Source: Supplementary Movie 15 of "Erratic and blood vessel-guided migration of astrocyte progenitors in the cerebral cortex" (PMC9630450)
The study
The authors examine how astrocyte progenitors move in the developing mouse cerebral cortex, using time-lapse imaging, lineage tracing and gene disruption, and test whether the chemokine receptors Cxcr4 and Cxcr7 play a part.

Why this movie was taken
It is a culture test of receptor disruption. Embryonic day 15 mouse brains were electroporated with CRISPR vectors and an EGFP vector; glial progenitors were grown from them and placed on tubes formed by primary mouse brain endothelial cells on Matrigel. Filming began the day after the cells were combined. Three panels, left to right: control, Cxcr4 CR#2 (CRISPR against Cxcr4), Cxcr7 CR#1 (CRISPR against Cxcr7). Grey is the transmission image, showing the endothelial tubes. Colours are assigned by computer from the progenitors' GFP: green where the signal overlaps the tube contours, red where it does not. The printed clock runs from 00:00 to 23:00, apparently hours:minutes, over 47 frames (about 30 min apart). No scale bar is visible.

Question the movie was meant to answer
Where do the progenitors move relative to the endothelial tubes, and does this differ between control and CRISPR-treated cells?

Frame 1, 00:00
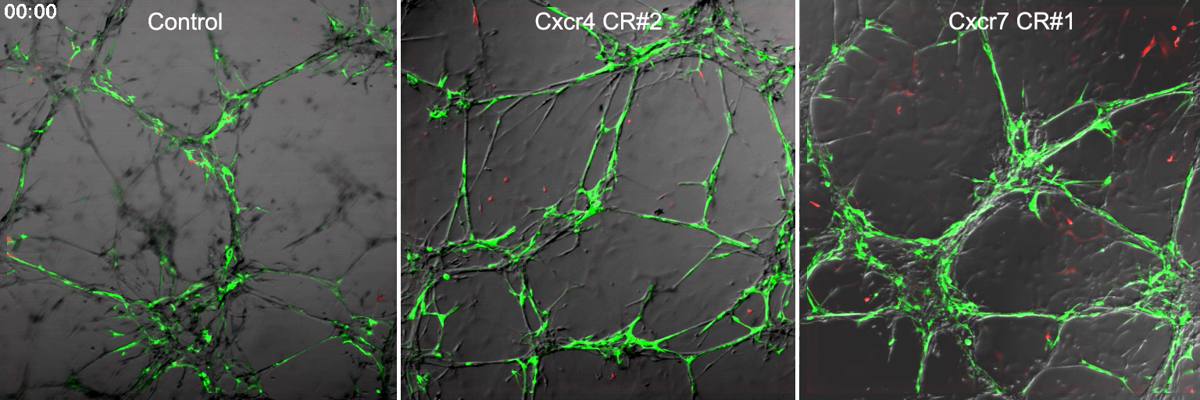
Brain endothelial cells have assembled on Matrigel into a network of cords meeting at multicellular nodes, a stand-in for the vessel plexus of the embryonic cortex. On it sit GFP-labelled glial progenitors, which include the cells that become astrocytes. In vivo, such progenitors can use vessels as tracks, gripping the endothelial surface and its matrix. Cxcr4 and Cxcr7 both bind the chemokine Cxcl12: Cxcr4 signals through Gi to polarise and steer migrating cells, while Cxcr7 mainly recruits arrestin and scavenges ligand, shaping the gradient. If endothelial Cxcl12 holds progenitors to vessels, losing either receptor should loosen that attachment.

The cells have already had about a day together, and most progenitors lie along cords or cluster at nodes in all three cultures, so initial association does not obviously require either targeted receptor. Progenitors on the Cxcr4-targeted cords are stretched along the endothelial axis, whereas the few in the gaps are small, rounded or short spindles. Off-tube cells are sparse in control and seem more numerous in the Cxcr7 culture, but network density differs between fields, and the tube call is only overlap in projection. Some GFP cells may also have escaped editing or retain receptor protein. Whether they stay attached is what the coming hours will test.

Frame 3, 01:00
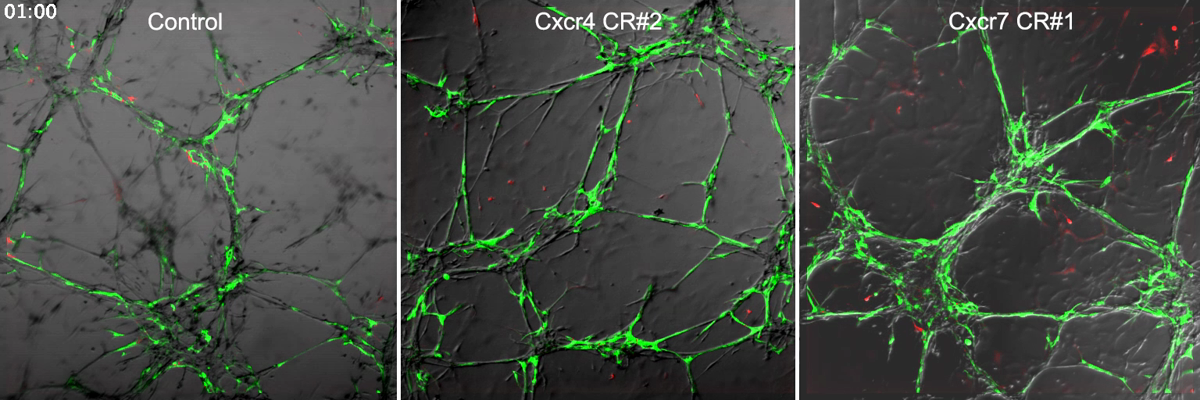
Over this first hour the progenitors keep their hold on the endothelial scaffold. The cords, nodes and gaps retain their layout in all three cultures, and most GFP-labelled cells stay stretched along the same segments, with no clear sign of mass detachment or directed movement. A migrating cell must repeatedly make and release adhesions, so displacement may simply be too slow to show yet. The cells are probably also held by several contacts at once, such as integrins on matrix and cadherins between cells, so losing one chemokine receptor need not release them quickly.

The apparent switches on and off the tubes are mostly not journeys. Beside the arching cord in the Cxcr4-targeted culture, a spindle cell at the tip of a thin process is scored off, on, then off the tube while barely moving. Control cells along the upper cord likewise become partly off-tube without leaving it. Such edge cells reflect where the contour is drawn, so real departure will require sustained displacement into a gap.

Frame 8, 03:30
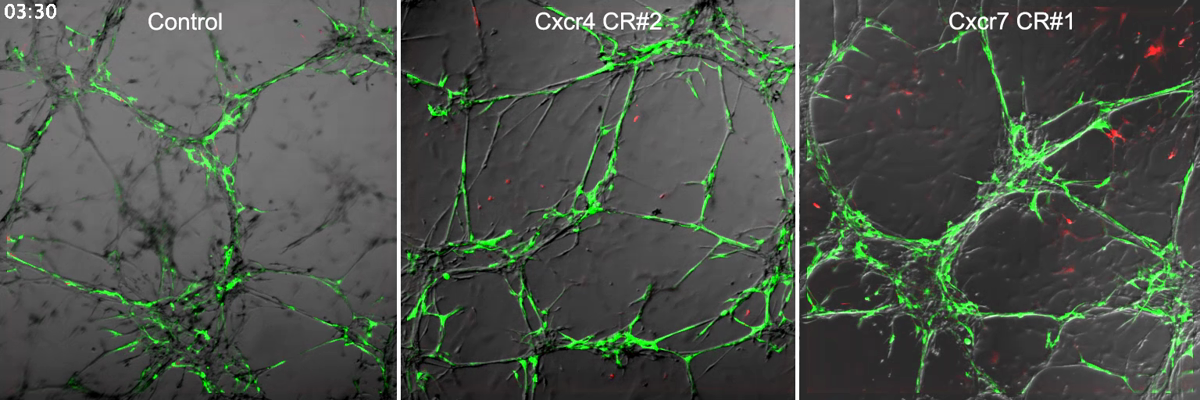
Most progenitors stay attached to a stable endothelial scaffold, but one Cxcr4-targeted cell now travels. The spindle on the thin strand hanging from the arching cord creeps toward the cord by about a third of its own length and is scored on-tube from 02:00. It follows the strand as a track, probably by making adhesions ahead and releasing them behind, so loss of Cxcr4, if complete in this cell, does not stop it approaching endothelium. At the branch point of the cord below, another Cxcr4-targeted cell begins to push a short spur into the gap.

In control, an elongated cell starts to extend outward from the lower right node along its cord. The shift there toward full tube association is otherwise mostly reassignment: the faint cell on the thin strand changes from off- to on-tube while staying in place, which is not evidence of attraction.

In the Cxcr7-targeted culture, a branched cell beside the upper right cord becomes scored off-tube by about 02:30 and stays so. It still lies against the cord, so this could be early detachment or a changed contour call. Nearby gap cells change shape but do not collect on the tubes.

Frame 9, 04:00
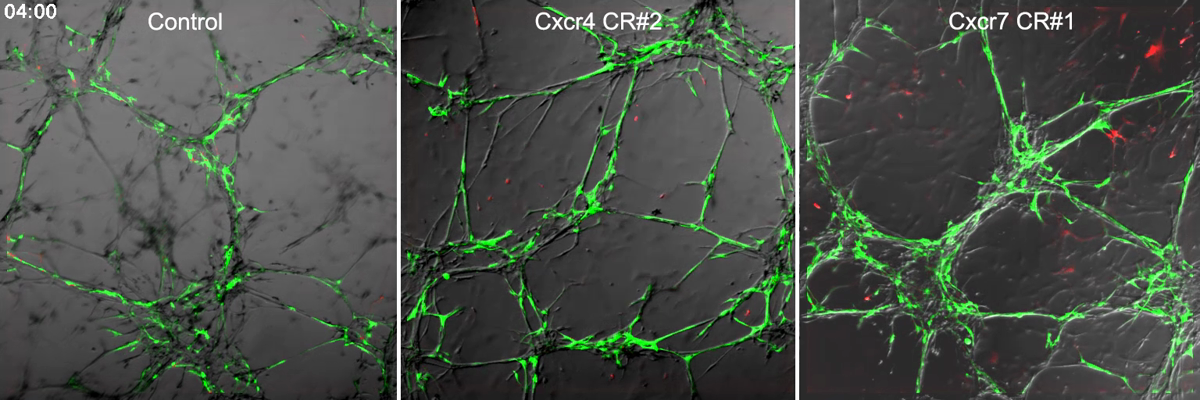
The progenitors hold their positions over this half hour, and no cell clearly leaves or joins an endothelial cord. In the Cxcr4-targeted culture, the process hanging from the arching cord has its tip newly scored off-tube, but the tip has barely moved and its base still joins the cord. The cell is probably exploring the matrix while anchored behind, and only the contour call has changed.

The two small cells in the same gap also stay put. The upper one becomes more compact, which could be retraction of its ends, poor adhesion or declining health. The lower one lies in line with fine processes reaching from the cords on either side, so it may still be tethered to the network despite its off-tube score.

A few control cells are again scored off-tube without evident travel, while the Cxcr7-targeted gap cells persist. This interval therefore does not separate the genotypes.

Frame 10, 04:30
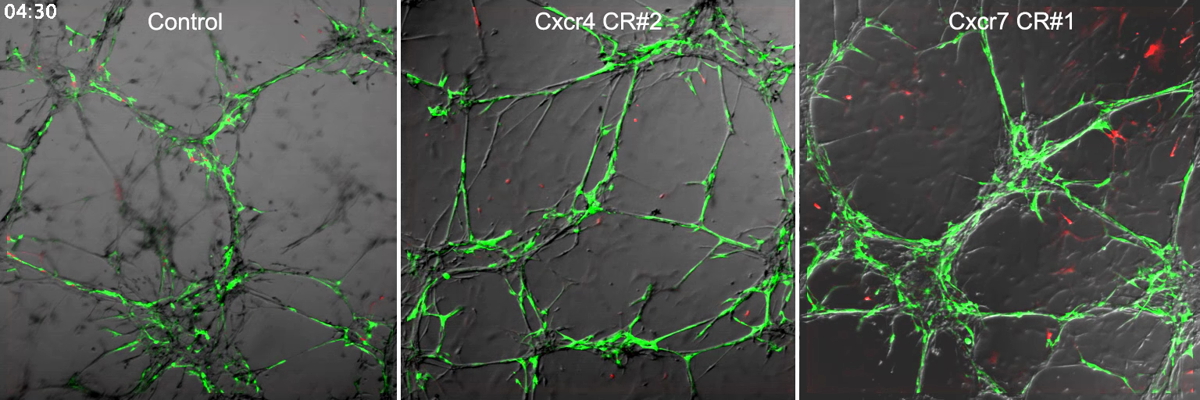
The progenitors stay attached over this half hour, but one Cxcr4-targeted cell is reaching off its cord. At the branch point of the lower cord its spur now points farther into the gap while its base still holds the endothelium. This could be a probe of the matrix or the first step of detachment. On the strand hanging from the arching cord, the spindle creeps on toward the cord and remains on-tube, so one Cxcr4-targeted cell is approaching endothelium while another extends away from it.

The cell ending on a curved process just below the central node becomes scored off-tube without moving, and its process still links it to the network. The faint thread reaching into the gap from the kink in the opposite cord was already there at 00:00, so it is a lasting process or tether, not a new filopodium. The upper isolated cell stays small and compact, whereas the lower one still lies along its fine tethers.

Control cells flip too: the faint cell on the thin strand, called on-tube at 03:30, is off-tube again in place. Several Cxcr7-targeted gap cells stand out more clearly, one as a tapered spindle, which may reflect polarisation on Matrigel, but I cannot trace any of them leaving a cord.

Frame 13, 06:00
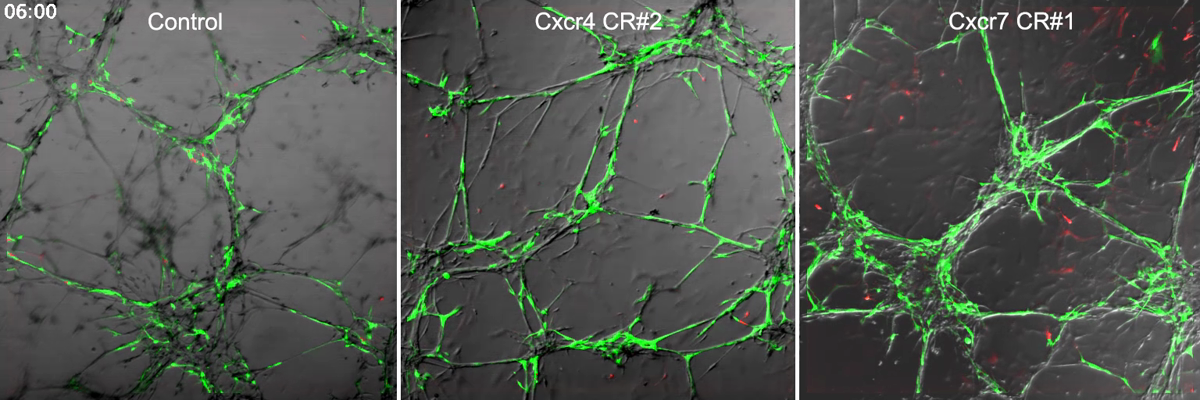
A Cxcr4-targeted progenitor leaves its cord. The spur at the branch point of the lower cord becomes a small cell body that pulls clear of the endothelium around 05:30-06:00 and lies just beneath it, still scored on-tube at first. Its front probably gained traction on the matrix before its rear adhesions let go. Above it, the spindle on the hanging strand reaches the base beside the arching cord, so cells in this culture move both toward and away from tubes. In control, a second small body appears on the long process of a gap cell and, by 06:00, lies near the lower right node, probably sliding along that process.

In the Cxcr7-targeted culture, the tapered gap spindle creeps by roughly half its length toward the far end of the upper right cord, so Matrigel does not simply fix such cells in place. The branched cell beside that cord flips between scores in place, which makes a changed contour call likelier than early detachment. Even the bright cell far out in the gap is now scored on-tube, although no cord has reached it. Real moves thus occur in all three cultures, and they are separate from the flickering score.

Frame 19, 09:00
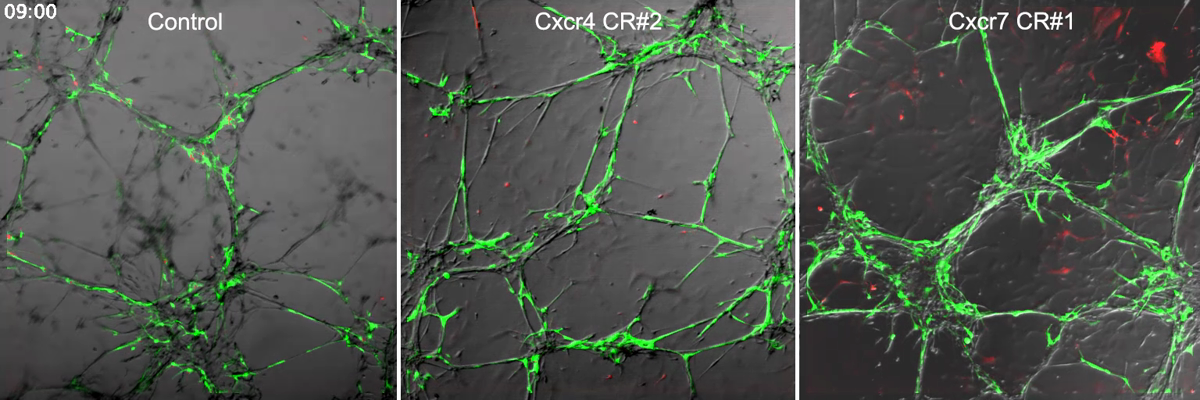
Several progenitors now migrate, on tubes as well as off them, while the endothelial cords hold their layout. In control, the elongated cell from the lower right node continues outward along its cord, having advanced by about its own length since the start. In the Cxcr7-targeted culture, GFP in a cell at the far end of the upper right cord shifts outward along a thin strand, as if its soma were gliding inside a process that lies on endothelium. Glial precursors are known to use vessels as such scaffolds (PMC11481185).

A second Cxcr7-targeted cell goes the other way. A small branched cell beside the upper right cord gives rise by 07:00 to an off-tube spindle, which climbs into the gap by more than half its length before 09:00, leaving a faint on-tube remnant behind. This is a traceable departure from beside a cord, though division or overlapping cells could contribute.

The Cxcr4-targeted cell that left the branch point moves slightly farther along the gap as its trailing link fades, and a star-shaped cell in the lower right loop drifts toward a thin strand. Off-tube scoring at the control junction and on the uppermost left Cxcr4 strand still changes in place. Departure therefore occurs in both targeted cultures.

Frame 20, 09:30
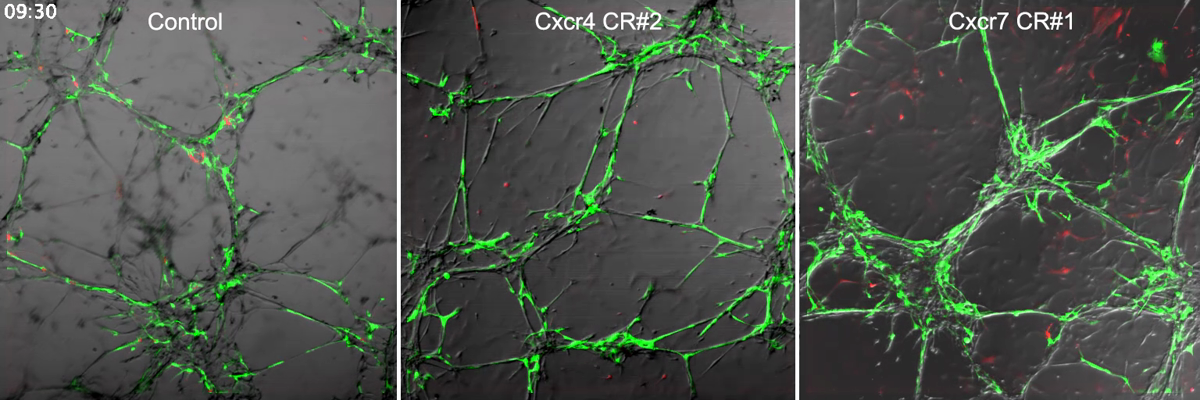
Most progenitors hold their positions over this half hour, too short for slow crawling to show much. In the Cxcr4-targeted culture, the small spindle that left the branch point and lies just beneath the lower cord changes from off- to on-tube without moving, so this is not reattachment. The compact cell in the gap above also stays put. Its neighbour still lines up with the fine thread reaching from the cord-side cell, so a tether remains plausible.

In the Cxcr7-targeted culture, the cell touching the lower cord, scored on-tube since about 07:00, is off-tube again in place, which further weakens any reading of that earlier switch as recruitment. The bright cell far out in the gap flips the opposite way, with no cord reaching it. The spindle that climbed away from the upper right cord stays in the gap, and the GFP shifting along the strand at that cord's end keeps spreading outward. Control cells at the cord junction and upper left node become partly off-tube too. Rescoring dominates this interval, so it does not separate the genotypes.

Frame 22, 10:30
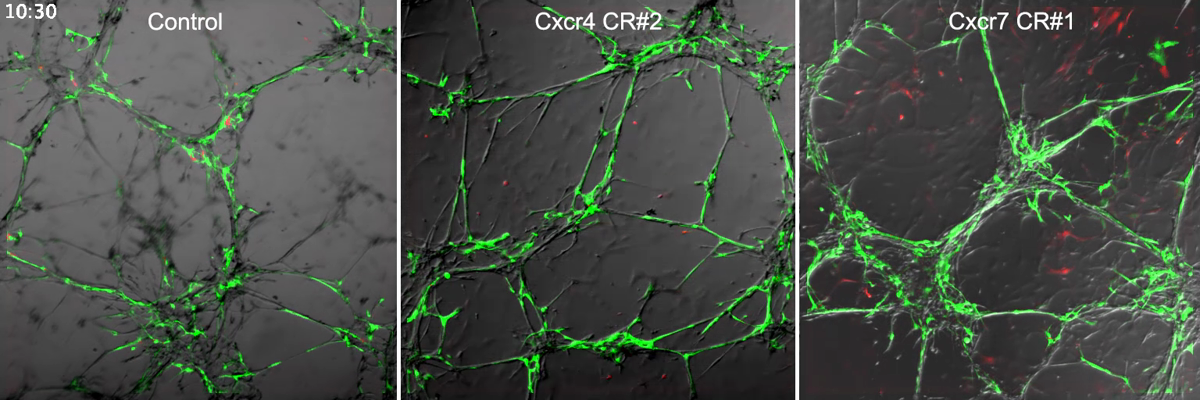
A Cxcr7-targeted progenitor completes most of a glide along an endothelial strand. At the far end of the upper right cord, GFP that lay near the cord fades there and gathers by 10:30 into a broad body toward the strand's outer end. This resembles somal translocation, in which a cell first lays down a process and then draws its body along it, and the strand keeps it on-tube throughout. Above the same cord, the off-tube spindle climbs a little farther into the gap and sends a fine process ahead of itself, so two neighbours are moving on different substrates. The bright cell farther out changes from a block to a branched outline without clear travel.

In the Cxcr4-targeted culture, the spindle that left the branch point is off-tube again and looks shorter, its cord-side process having faded while its body stays put. It is probably losing the last of its trailing link, and the on-tube score at 09:30 was not reattachment. The lower isolated cell still sits at the end of its fine thread, and the compact one above is unchanged. The star-shaped cell in the lower right loop still approaches its strand. The uppermost left strand loses its off-tube score, probably by rescoring.

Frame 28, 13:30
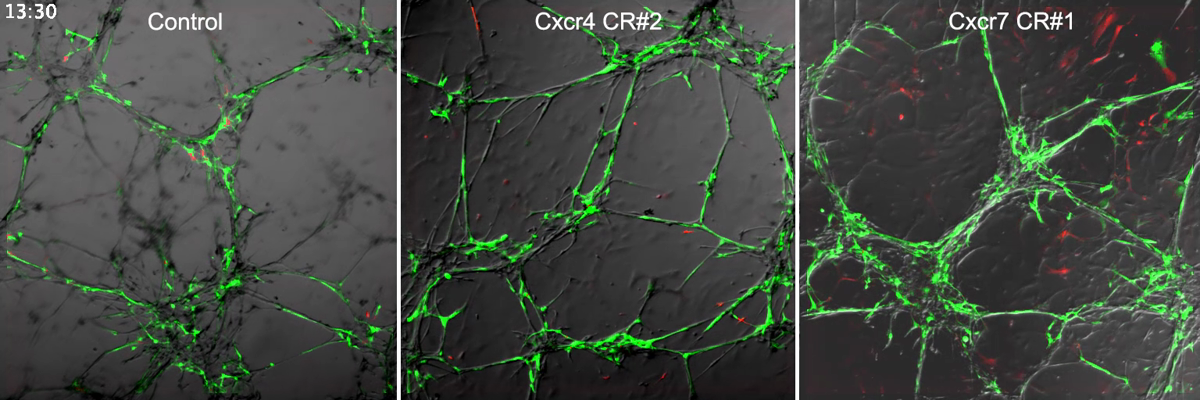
Progenitors cross between cord and gap in these three hours. In the Cxcr4-targeted culture, the star-shaped cell of the lower right loop reaches its thin strand by about 11:30-12:00 and stays in contact, so a gap cell without full Cxcr4 targeting or despite it can still join endothelium. A fine link to that strand was visible from the start and probably guided it.

In the Cxcr7-targeted culture, the spindle climbing from the upper right cord moves quickly between 11:00 and 12:00. It has then covered about one and a half of its lengths since 07:00, and it joins a line of elongated cells in the gap. Below the cord, one small cell follows an arc to settle among neighbours near the cord's end. Another bright patch, at the tip of a cell reaching from the central node, stretches into the long, thin off-tube profile seen by 13:00-13:30. That profile contains at least two parts and could be a dividing or migrating cell. The bright gap cell extends a broad foot toward the cord while its body barely travels.

A control cell on the diagonal strand rounds from about 11:00, perhaps for division or in decline. Off-tube scoring at the control junction changes in place.

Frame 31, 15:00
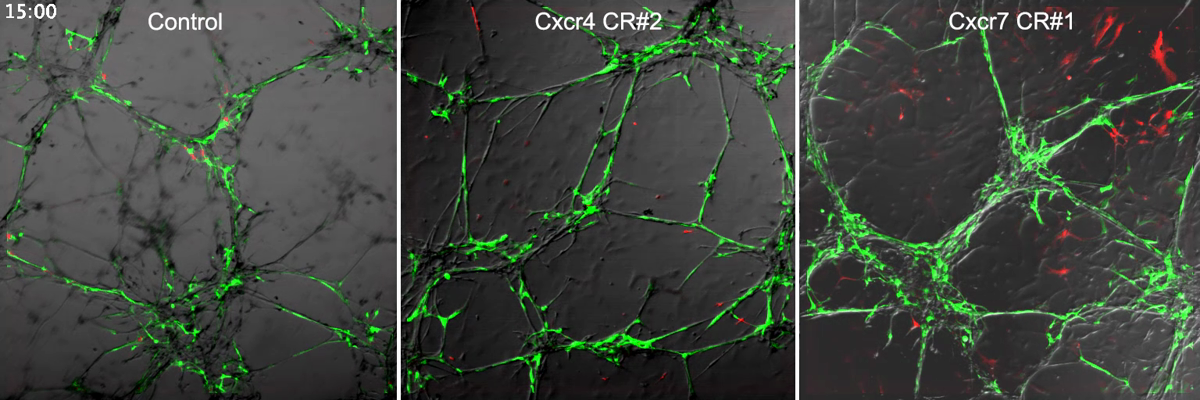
A Cxcr7-targeted progenitor moves away through the gap. By 14:00 the long, thin profile below the upper right cord has parted into two pieces. The lower one becomes a separate spindle that slides toward the space between the lower right and far right cords, while the upper one draws back toward the patch where both began. The stretched profile was therefore part of real displacement, probably one cell crawling or two sister cells separating, although no rounded mitotic cell was seen just before.

More of this culture's GFP is now off-tube: about a tenth of the scored area, compared with about 4% in the first hour. Earlier migrants contribute, but much of the rise comes from cells far from any cord that became brighter and more elongated. The bright gap cell is rescored off-tube, tail first and then body by 15:00, and its foot now lies close to the cord without joining it.

The Cxcr4-targeted spindle beneath the lower cord switches to on-tube and back without moving, and the star-shaped cell remains on its strand. Control scores flicker in place, and the rounded control cell on the diagonal strand has largely disappeared. Off-tube movement is clearest without Cxcr7, but one field cannot assign it to the receptor.

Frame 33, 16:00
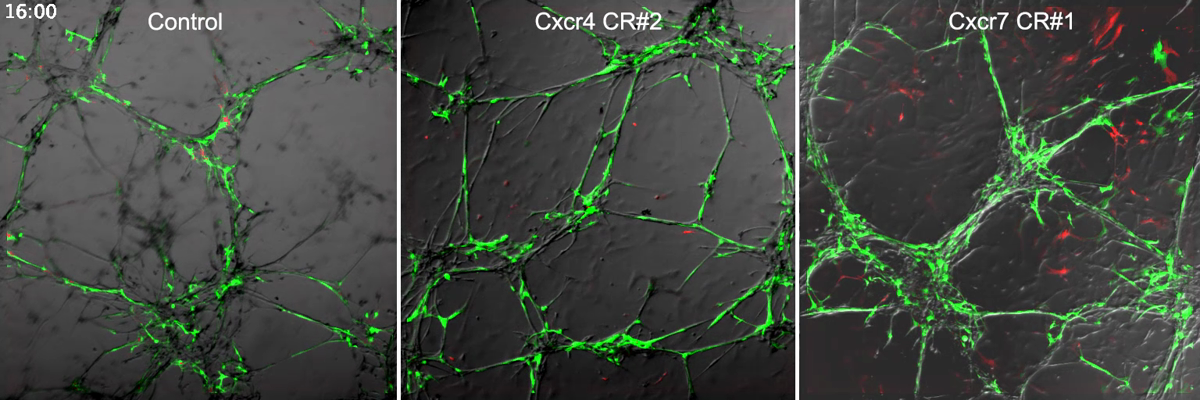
Most progenitors keep their positions on the endothelial cords through this hour, while the Cxcr7-targeted spindle that separated by 14:00 continues slowly through the gap. It is now a clear tapered cell between the lower right and far right cords, away from the patch it came from, so it has kept ground instead of springing back like a brief probe.

In control, cells along the lower left cord are scored off-tube at 15:30 and mostly on-tube again by 16:00 without moving. The Cxcr4-targeted spindle beneath the lower cord flips on-tube and back in place, and cells at the lowest cord flicker the same way. The two isolated cells stay put, the lower still with a short, faint process that has not lengthened, and the star-shaped cell remains on the thin strand it reached earlier.

In the Cxcr7-targeted culture, the bright gap cell is split from 15:30, its body scored on-tube and its tail off-tube, although no cord has reached it. Cells near the end of the upper right cord dim or are rescored, then reappear as off-tube by 16:00, with no traceable departure. The gap population thus mixes long-standing residents with a few cells that migrated there.

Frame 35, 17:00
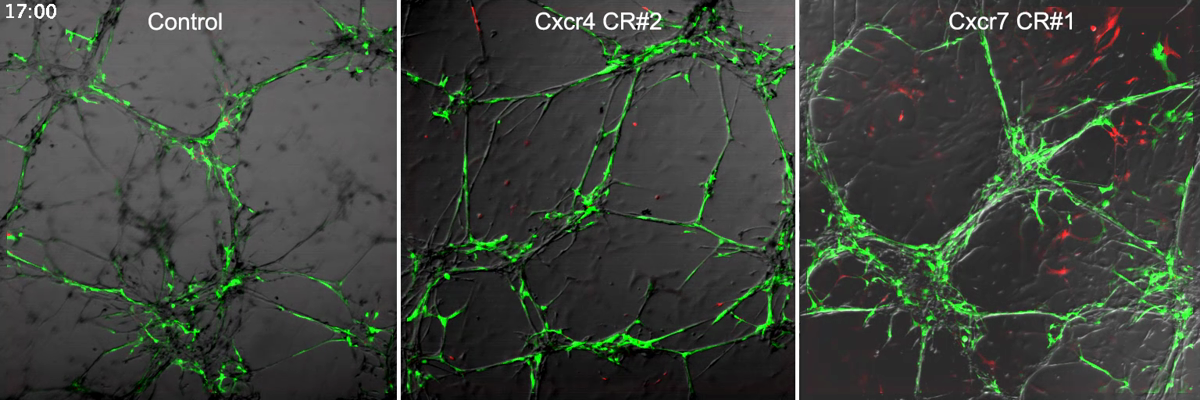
A small Cxcr7-targeted cell parts from its neighbour while most cells on the cords stay attached. Near the end of the upper right cord, a curved cell carries a broad lower body at 16:30; by 17:00 a separate small body lies just below it in the gap, scored on-tube although no clear cord runs there. It may be a daughter cell or a cell sliding off its neighbour. Beside the lower right cord, an elongated cell draws in by 16:30 and remains rounded at 17:00; rounding before division is possible, but no daughter cells are visible. The bright gap cell turns fully off-tube, then mostly on-tube, without travelling.

In the Cxcr4-targeted culture, the off-tube profile beside the lower right cord has a traceable origin. It is the tip of a cell that had branched from that cord by 03:30 and still hangs from it by a thin process, so it is exploring the gap while tethered. The spindle beneath the lower cord is rescored on-tube, and the uppermost left strand is off-tube again. Control junction cells become almost entirely on-tube in place. Outward movement is therefore not confined to Cxcr7-targeted cells, though those in the gaps are the more numerous.

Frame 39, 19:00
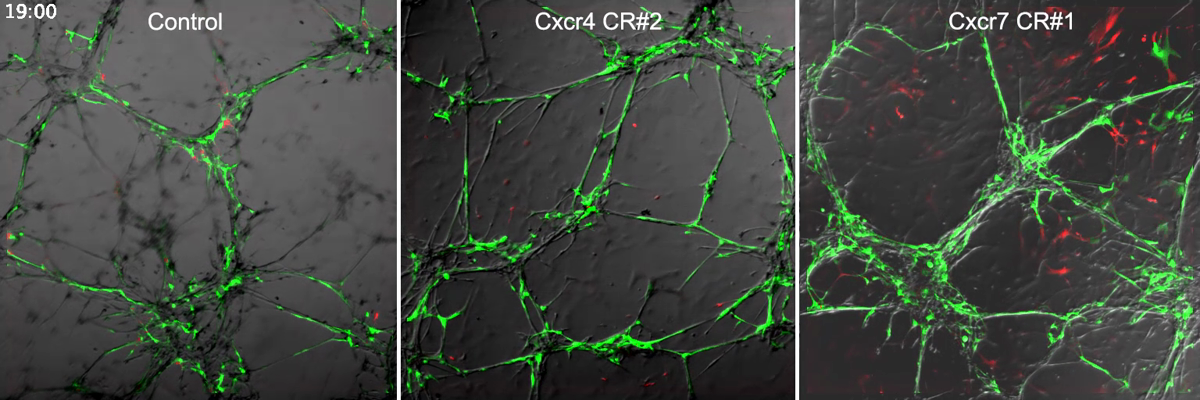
The Cxcr7-targeted spindle between the lower right and far right cords keeps crawling, while most cells on the cords stay attached. It draws up its trailing end, shortens and creeps by less than a body length farther from the nearer cord. This resembles crawling in which adhesions release at the rear, and it continues the displacement that began when the cell separated from the patch below the upper right cord by 14:00. Near that cord, the small body that parted from the curved cell by 17:00 moves slightly deeper into the gap and, from 18:00, lengthens a tapered process, probably testing the Matrigel.

The cell that rounded at 16:30 dims and spreads thinly by about 18:00 without visible daughters, making re-spreading likelier than division. A rounded, briefly double body also appears above the upper right cord at 17:30-18:00, which could be division, a dying cell or debris. The bright gap cell flips scores in place.

Control junction cells gain off-tube scoring without moving, and the Cxcr4-targeted strand merely flickers. Gap cells can thus crawl slowly for hours, but this movement cannot be assigned to Cxcr7 loss.

